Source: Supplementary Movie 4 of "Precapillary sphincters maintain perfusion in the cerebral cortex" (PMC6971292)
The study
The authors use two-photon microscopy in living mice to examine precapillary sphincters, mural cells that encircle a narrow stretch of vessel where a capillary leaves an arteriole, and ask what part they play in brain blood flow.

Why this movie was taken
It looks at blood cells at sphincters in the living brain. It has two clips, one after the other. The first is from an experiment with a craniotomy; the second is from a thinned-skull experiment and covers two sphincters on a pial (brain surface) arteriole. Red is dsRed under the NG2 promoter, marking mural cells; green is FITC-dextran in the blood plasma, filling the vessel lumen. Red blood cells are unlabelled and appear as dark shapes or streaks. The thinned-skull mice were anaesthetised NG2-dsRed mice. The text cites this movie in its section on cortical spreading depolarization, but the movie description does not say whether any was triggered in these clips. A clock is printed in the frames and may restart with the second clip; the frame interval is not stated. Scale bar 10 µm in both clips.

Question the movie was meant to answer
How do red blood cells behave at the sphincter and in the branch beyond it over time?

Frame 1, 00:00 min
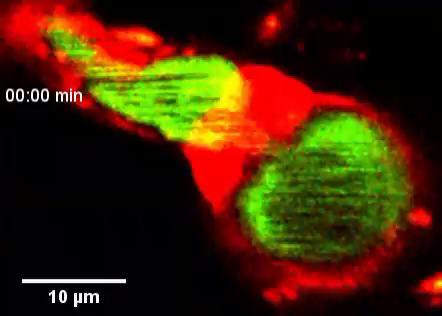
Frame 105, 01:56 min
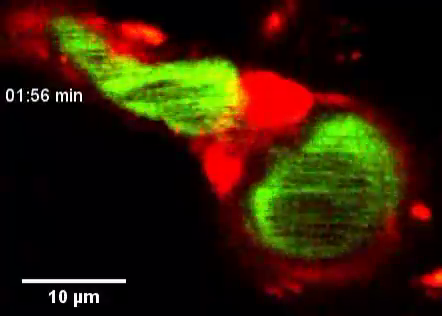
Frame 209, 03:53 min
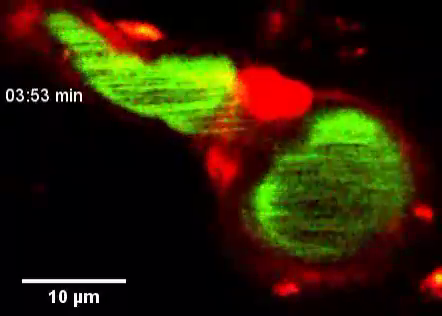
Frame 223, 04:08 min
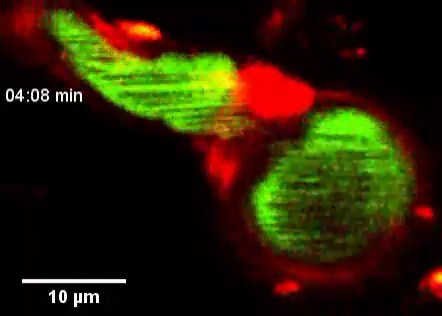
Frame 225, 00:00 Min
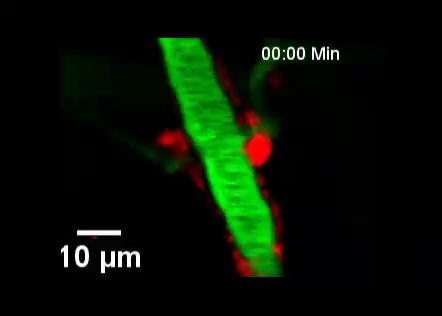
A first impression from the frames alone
The stuck cell may act as a leaky filter that lets plasma through, not a seal. Seen: when the branch stalls (for example frame 141), the bulb and the whole visible capillary become smooth, bright plasma with almost no cell shadows, usually within one sample. Stopped blood should instead leave motionless dark cells in place. Inference: cells already past the neck drained away, and their volume was replaced partly by bulb narrowing (about 7.5 to 6 and then 5 µm) and probably partly by plasma leaking past the plug. If so, a 'stall' is an interval of plasma-only perfusion, which would deprive the capillary of red cells without stopping plasma. Refilling from connected capillaries is an alternative.

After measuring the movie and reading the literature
Stalled brain capillary branch holds mostly plasma
When a blood cell jams the narrow gate into one brain capillary, the vessel just beyond fills with nearly cell-free plasma within about two seconds (4 of 5 stalls), but the film does not show plasma continuing to flow past the jam, and the one clean test in the second clip suggests it hardly moves.

A precapillary sphincter is a narrow gate where a capillary leaves a brain arteriole and opens into a wider bulb. In the craniotomy clip a cell repeatedly jams this gate. The first reader saw the branch turn to smooth plasma and proposed that the plug leaks plasma.

What could not be tested comes first: nothing marks plasma during these stalls, and usable frames are 2.2 s apart, so plasma motion in clip 1 is unmeasured. The nearest substitute, in clip 2, went against a lasting leak.

The observation holds, with limits. It covers one vessel and 5 episodes. All 17 stalled frames are brighter, smoother and narrower than 40 flowing frames, without overlap. Dark area inside the lumen falls below the lowest of 95 flowing frames in 15 of 17; frames 153 and 167 do not. The bulb is thus nearly cell-free at the first kept frame in 4 of 5 episodes. The capillary still shows dark gaps then in 3 of 5.

Where did the cells go? In 5 of 5 episodes the bulb keeps 65-82% of its width squared at first. Shrinkage expels mixed blood, so it cannot empty the rest; plasma must have entered (inference). Only one gap, 129 to 131, is seen to clear within a stall. Plasma is raised in the neck in 2 of 17 frames, both in one episode and within the range seen in flow; 14 frames show almost none. At the flux in Fig. 4, half a percent of normal flow for a second would be enough, so a brief inflow suffices.

Clip 2 shows how this may end. A dark cell-like gap opens 6 of 8 neck-plug stalls and, in 5 of those 6, has moved outward or gone by the next kept frame. In the one stall clean enough to follow, it jumps about 7.7 um, then stays within 1.1 um for 3.3 s. That is wash-out, then near arrest, but in 1 of 8 stalls; two others are spoiled by video compression, one still creeps over 3 frames, and others leave no marker. Backfilling from neighbours and masking by projection or clipping remain possible.

The paper reports stalls that occlude the capillary and, separately, models plasma skimming. Its figures viewed (3, 4, 6, 7; Supplementary 2, 3) show no stall time course. Other movies, seen as stills, show no such stall. What is left as new is modest: a stalled branch that narrows and holds mostly plasma. Why the cell sticks, and whether plasma keeps moving past it, are untested. A bleached plasma spot in the bulb would decide.

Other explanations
(a) Sustained plasma-only perfusion past the plug (first reader), about 12%. For: cleared bulb, neck thread in 2 of 17 frames. Against: no visible neck plasma in 14 of 17 (a thin sleeve could be unresolved), continued narrowing, the one trackable clip 2 column. Not excluded for clip 1.
(b) Backfilling from connected capillaries, about 12%. Direction not measured in clip 1; tip brightness varies through 143-155. Clip 2 troughs move outward in the stalls followed, at least at onset.
(c) Recoil alone, about 3%: 65-82% of width squared remains, 5 of 5 episodes.
(d) Optics, about 8%: clip 1 may be a maximum projection (whisker-stimulation Methods and Fig. 3 legend; 'Stimulation' label) and green is clipped, so still cells could be masked. Against: stopping cells should not lower the instantaneous dark fraction; still cells do show in 119, 129, 167 and clip 2.
(e) Codec freezing: affects clip 2 (227-247 fully unchanged; 275-293 86%, 323-345 82%), whose stillness is discarded.

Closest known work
PMC6971292 (source, opened) is nearest: it reports RBC stalls that occlude the first capillary and models plasma skimming at sphincters (Fig. 7d). Left as new: only the description that the stalled branch narrows and becomes nearly cell-free (4 of 5 episodes, one vessel). Others, opened by keyword only: PMC12340613 (single-capillary stalls and hypoxia; passage returned uses plasma vs RBC passage to count flux); PMC10495839 (stall detection); PMC13334891 (stall review; only references matched); PMC12634987 (later sphincter paper; no match). PMC6750893 and PMC6277127: abstract openings only. The searches cover open-access titles and abstracts, so absence is weak evidence.

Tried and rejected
Drift: none. Fixed-box dark fraction: replaced by each frame's own mask, because the narrowing edge enters the box. A check's 'width^2 ratio' column is mislabelled (it squares bulb brightness) and is not used; widths are taken from a check. My first draft said the gaps at both 119 and 129 cleared by 131: wrong, flow resumed after 119. Clip 2 stillness in 227-247, 275-293, 323-345: rejected (codec). Stall 507-561: shallow trough only (ratio 0.57-0.79), 43% unchanged, no clear cell, not used. Stall 677-681: too short and shallow. Clip 2 plug at the bulb exit (431-441) creeps 7.5 px outward in 4.2 s, a different plug site. Even frames were not available. Photobleaching or particle tracking cannot be done on this file.

